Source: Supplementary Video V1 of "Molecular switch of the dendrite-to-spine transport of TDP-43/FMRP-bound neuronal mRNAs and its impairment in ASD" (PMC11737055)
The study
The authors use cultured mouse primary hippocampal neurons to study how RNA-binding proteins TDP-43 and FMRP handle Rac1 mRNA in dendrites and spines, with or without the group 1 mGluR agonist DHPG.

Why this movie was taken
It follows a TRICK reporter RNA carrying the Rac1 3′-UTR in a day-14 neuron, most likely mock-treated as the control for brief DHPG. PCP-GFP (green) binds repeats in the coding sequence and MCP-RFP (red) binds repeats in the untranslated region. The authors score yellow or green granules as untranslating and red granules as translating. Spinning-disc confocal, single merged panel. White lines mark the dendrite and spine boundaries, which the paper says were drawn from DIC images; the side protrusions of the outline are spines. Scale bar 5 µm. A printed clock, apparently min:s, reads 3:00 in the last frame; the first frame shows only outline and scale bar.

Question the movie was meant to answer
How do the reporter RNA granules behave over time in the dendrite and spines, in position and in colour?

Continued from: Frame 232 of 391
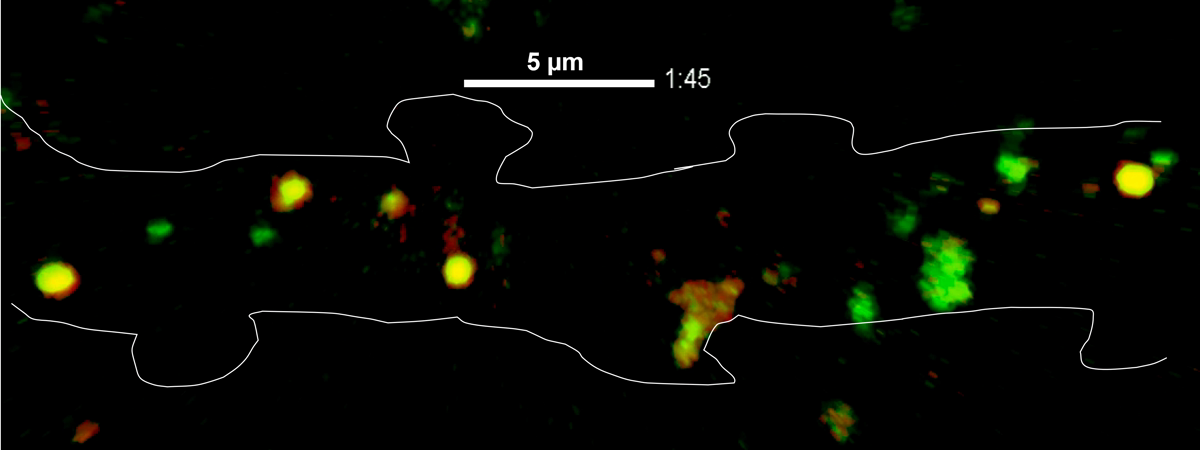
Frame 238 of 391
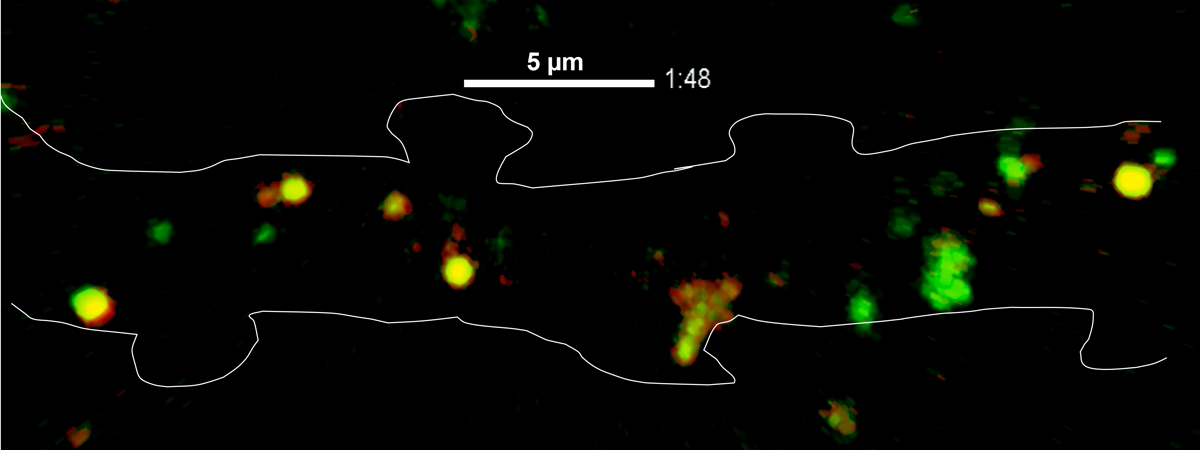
The large untranslated granule commits to its return, moving about 1.1 µm in three seconds (nearly 0.4 µm/s) toward the lower left spine, well up on the previous step and close to the average of its run away from it. Two successive steps in this direction make motor-driven transport much likelier than slack on a tether. It also angles back toward the membrane, and its PCP-GFP stays within about 0.1 µm of the line it followed when leaving, so it is probably retracing the same microtubule or bundle. Its near edge is now within about 1 µm of the spine neck, but it is still in the shaft. MCP-RFP leads only slightly on the spine side, and PCP-GFP stays bright, so there is no sign of translation.

The upper left granule, itself nearly stationary, extends an MCP-RFP-rich lobe about 0.7 µm to its side. Some PCP-GFP remains there, and earlier lobes were drawn back, so shedding is unproven. The docked cluster rearranges, with PCP-GFP spread farther along its length, but keeps its place.

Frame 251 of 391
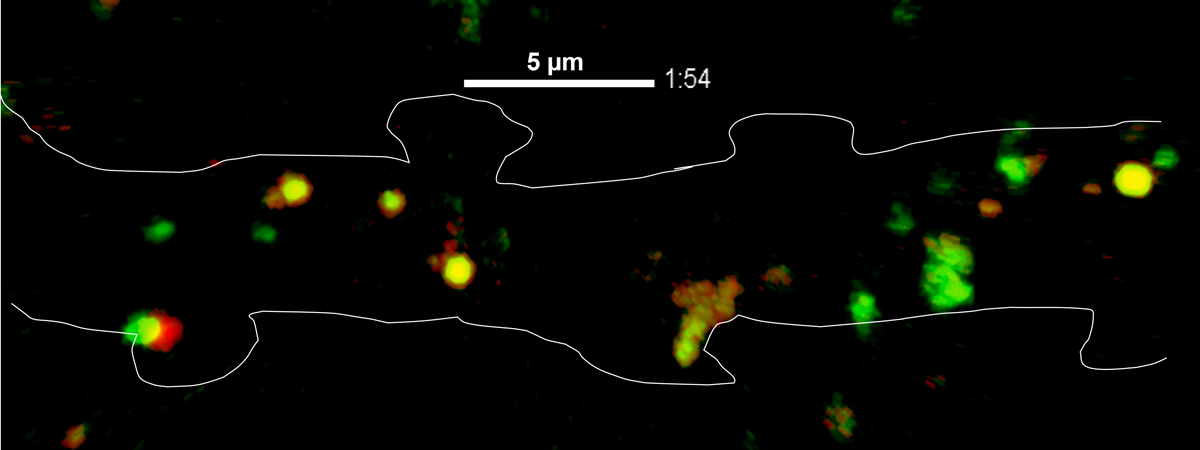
The large untranslated granule keeps returning and re-enters the mouth of the lower left spine, again from the side it started on. Its PCP-GFP moves about 0.7 µm by 1:51 and 0.9 µm more by 1:54 (0.2-0.3 µm/s), slower than the previous step. MCP-RFP covers about 1.2 µm in the second step and now leads by roughly 0.5 µm into the spine mouth, so the granule probably sped up between the exposures. PCP-GFP stays bright, which argues against translation. It has kept within about 0.1 µm of the line it followed on its way out, so a shared microtubule track looks more likely still. Repeated approach along one line could come from the track's layout rather than attraction to the spine. The path is turning parallel to the shaft, so passing the spine is still as likely as entering it.

The upper left granule draws its MCP-RFP-rich lobe partly back. A small MCP-RFP-rich fragment ends up against the anchored mid-shaft granule, another brief contact whose outcome is unclear. The other large granules and the docked cluster hold their places.

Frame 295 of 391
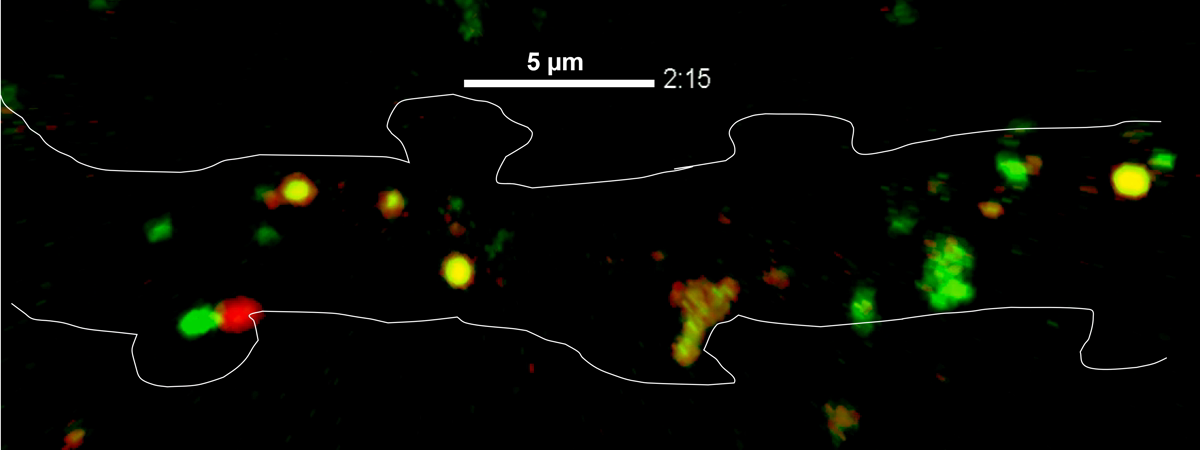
The large untranslated granule stalls in the lower left spine's mouth, then breaks away across it. It gains about 0.6 µm by 1:57, slips back as far by 2:00 and lingers until 2:03, as if opposing motors or a transient tether checked it. It creeps forward through 2:12. By 2:15 PCP-GFP has advanced only about 0.5 µm, while MCP-RFP has jumped about 1.4 µm nearly to the neck's far edge, beyond the point where its first visit turned back. The path skirts the mouth rather than heading toward the spine head, so bypass looks likelier than delivery.

The coats largely overlapped during the stall but now lie about 1 µm apart, their widest split, and PCP-GFP is stretched along the path. That fits a sudden run between exposures. Translation should not leave a bright PCP-GFP body behind, but scoring this time point alone could mistake the pair for separate translated and untranslated granules. True splitting is unlikely, though only renewed overlap would exclude it.

The other large granules and the docked cluster stay anchored.

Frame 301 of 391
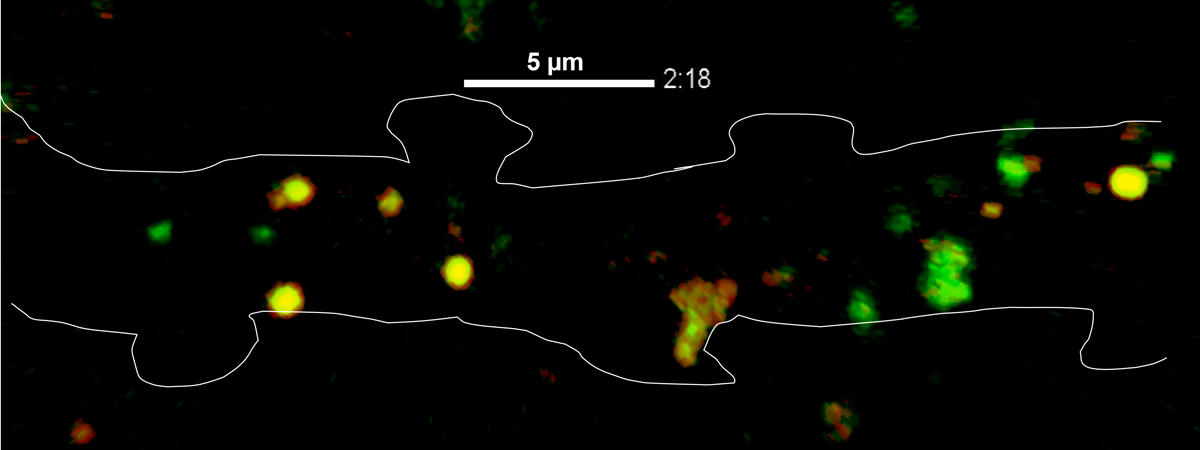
The large untranslated granule breaks clear of the lower left spine as a single body and, for the first time, crosses its whole mouth, settling against the shaft membrane just beyond the far edge of the neck. Its PCP-GFP covers about 2.3 µm in three seconds (roughly 0.8 µm/s), its fastest step so far, while its MCP-RFP moves only about 1.4 µm. The trailing coat has thus caught up, and the two now overlap almost completely. This makes true splitting into separate translated and untranslated granules very unlikely: the wide gap at 2:15 was a burst between exposures. PCP-GFP remains bright, so there is no sign of translation.

The renewed overlap suggests the granule has slowed or paused. It has now visited this spine's mouth twice, turning back the first time and running past the second, without delivery to the head. Similar interrupted and multidirectional movements, with brief visits to several synapses, are described for Rgs4 reporter RNA in dendrites (PMC6639396).

The upper left granule's lobe now sits closer in and shows more PCP-GFP, again favouring reversible attachment over shedding. The docked cluster and other large granules stay anchored.

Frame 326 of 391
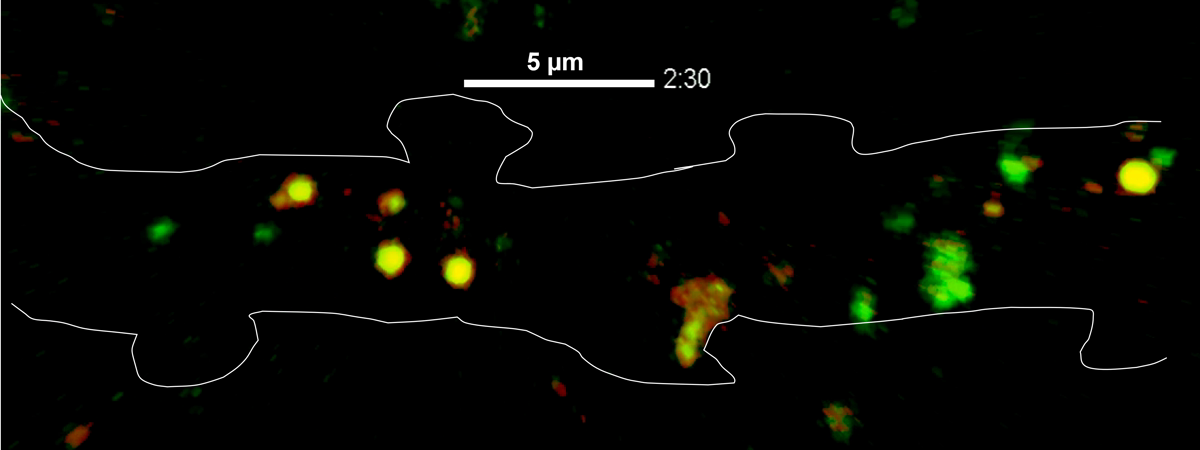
The large untranslated granule makes another fast run, leaves the lower left spine behind and stops in mid-shaft between the anchored granule and its upper partner. It creeps about 0.3 µm by 2:21. At 2:24 MCP-RFP has jumped about 1 µm ahead while PCP-GFP has barely moved, so the two coats sit almost completely apart. By 2:27 PCP-GFP has covered about 2.3 µm (0.8 µm/s) and they overlap again. This second full split and rejoining strongly supports a burst between exposures rather than translation; at 2:24 alone, one granule would score as a translated one beside an untranslated one.

It then shifts about 0.2 µm by 2:30, about 3 µm from where it stood at 2:18. From 2:21 to 2:30 both coats shrink together by roughly 15%, so a small change of focus or compaction is likelier than translation, which would take PCP-GFP alone. Stopping so abruptly, 1.5-2 µm from two other granules, suggests motor release or capture on a shared scaffold, though it may simply be pausing.

The upper mid-shaft granule's MCP-RFP edge shifts from side to side, and MCP-RFP specks gather beneath it, but transfer between granules is unproven. The docked cluster holds its place.

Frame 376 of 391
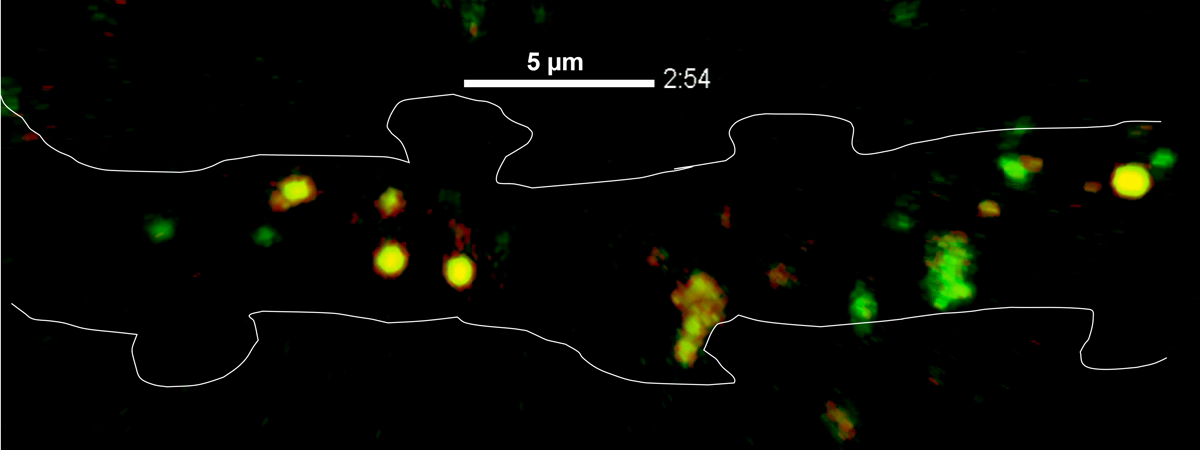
The large untranslated granule stays parked in mid-shaft, next to the anchored granule and its upper partner. It moves by no more than about 0.1 µm over 24 s, held more tightly than in its earlier stalls, when it slid back and forth. This favours capture on a local scaffold or cytoskeletal anchor over a brief pause, although motors could still restart it. Its coats overlap throughout, as expected if the earlier splits came from motion between exposures. PCP-GFP stays bright, so neither transport nor arrival here visibly triggered translation, though loss from a few RNAs in such a bright granule could go unseen.

The cluster docked at the lower middle spine rearranges without leaving. Its MCP-RFP-rich upper arm draws in, and by 2:45 PCP-GFP is more evident in its upper part, so it shows no shift toward translated RNA. MCP-RFP specks gather above the anchored granule but do not visibly join it. Elsewhere, large granules only jostle, and no clear granule enters the upper spines.

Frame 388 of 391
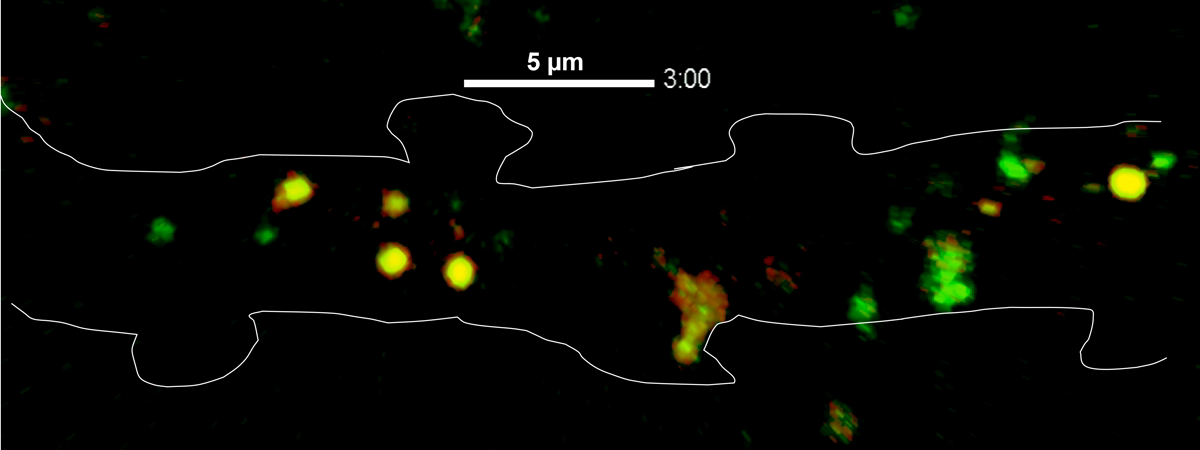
The dendrite ends the recording as it began, with most of its bright reporter RNA in an untranslated store. The formerly mobile granule has now stayed parked in mid-shaft for about 30 s, shifting by less than 0.1 µm in the last six seconds with both coats overlapping. That adds support for local capture, though its runs were always intermittent. The other large granules also keep bright PCP-GFP and merely jostle.

The cluster docked at the lower middle spine spreads slightly in its upper part, where MCP-RFP becomes more prominent again. Its balance of coats has swung both ways, so rearrangement or focus is likelier than a burst of translation. Since the opening seconds the whole cluster has lost about a fifth of its displayed PCP-GFP and a tenth of its MCP-RFP. The PCP-GFP-dominated bodies have faded more, by about 40-90% without gaining MCP-RFP, so bleaching of PCP-GFP probably shifts the balance too. Nearby faint MCP-RFP-rich specks are too unstable to score.

Over three minutes, probably without stimulation, one granule thus visited a spine's mouth twice, first turning back and then running past, without delivery. No bright granule clearly lost PCP-GFP alone, although the brightest are saturated, so slow translation, or translation of a few RNAs, could go unseen.

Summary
Neurons store many mRNAs in repressed granules that motors can carry along dendrites. In this TRICK reporter, PCP-GFP together with MCP-RFP marks untranslated RNA, and a first round of translation removes PCP-GFP. Over three minutes, most bright granules kept both coats and stayed anchored, jostling or briefly contacting smaller material.

One micrometre-wide granule was the exception. It crept toward the lower left spine (0:27-0:54) and ran into its mouth (0:54-1:00). It then reversed, ran back out by the same side and continued 5.5 µm to the field's edge (1:03-1:15), averaging near 0.46 µm/s. After short reversals it returned (1:42-1:54) along the same line to within about 0.1 µm, stalled in the mouth (1:57-2:12), and only then crossed it and ran on at about 0.8 µm/s in bursts. From 2:27 to 3:00 it stayed parked between two mid-shaft granules. These pauses, runs and reversals on one line fit bidirectional motor transport along microtubules, followed by probable local capture. Its coats separated during runs and overlapped at rest. In every large step MCP-RFP lay between the current and next PCP-GFP positions, so the splits reflect movement between exposures rather than translation. The cluster at the lower middle spine rearranged but remained docked.

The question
The movie answers this partly. Position is fairly clear: most large granules stay put, while one visits a spine's mouth twice, turning back the first time and running past the second, without delivery (1:00, 1:15, 1:54, 2:18, 3:00). One cluster persists at a spine base, and no clear granule enters the upper spines. For colour, no bright double-labelled granule clearly lost PCP-GFP alone, so the bright store appears untranslated throughout. Sequential exposure can mimic translation at 0:57, 1:54 and especially 2:15 and 2:24. Fading adds a second bias: bodies with almost only PCP-GFP lose about 40-90% of it without gaining MCP-RFP, so bleaching could push dim granules toward a translating score. Faint MCP-RFP-rich specks are too unstable to score, the brightest granules are saturated, and translation of a few RNAs could be hidden. One dendrite, probably mock-treated, cannot show any DHPG effect or typical behaviour.

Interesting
1. The mobile granule parks 1.5-2 µm from two others and barely moves for 30 s. This could mean capture at a shared shaft scaffold, perhaps actin or a mitochondrion. Confidence: moderate for the stop, low for the cause. Test: co-image these structures, record longer, and depolymerise actin or microtubules.

2. The upper mid-shaft granule moves away from its anchored partner, from about 1.1 µm at 0:54 to 2.5 µm by 1:54. It was already 1.9 µm away when an MCP-RFP-rich fragment appeared at 1:18, and the two touched from 1:33, so contact did not start the move. Granules may still exchange RNA as they rearrange. Confidence: high for the shift, low for exchange. Test: photoconvert one granule's coat protein and follow it, with simultaneous two-colour imaging in depth.

3. Large PCP-GFP-dominated bodies stay nearly immobile while steadily fading. Translation cannot produce them, and their fading without any rise in MCP-RFP points to bleaching. They could be coat-protein aggregates, autofluorescent lysosomes or RNA fragments lacking the untranslated region, and scoring them as untranslating could bias results. MCP fusion protein alone can aggregate in neurons, and some of those aggregates move (PMC10914971), so even mobile bodies need this control. Confidence: high that they fade in place, low on identity. Test: reporter-free controls, bleaching correction, lysosome markers and two-probe single-molecule FISH.

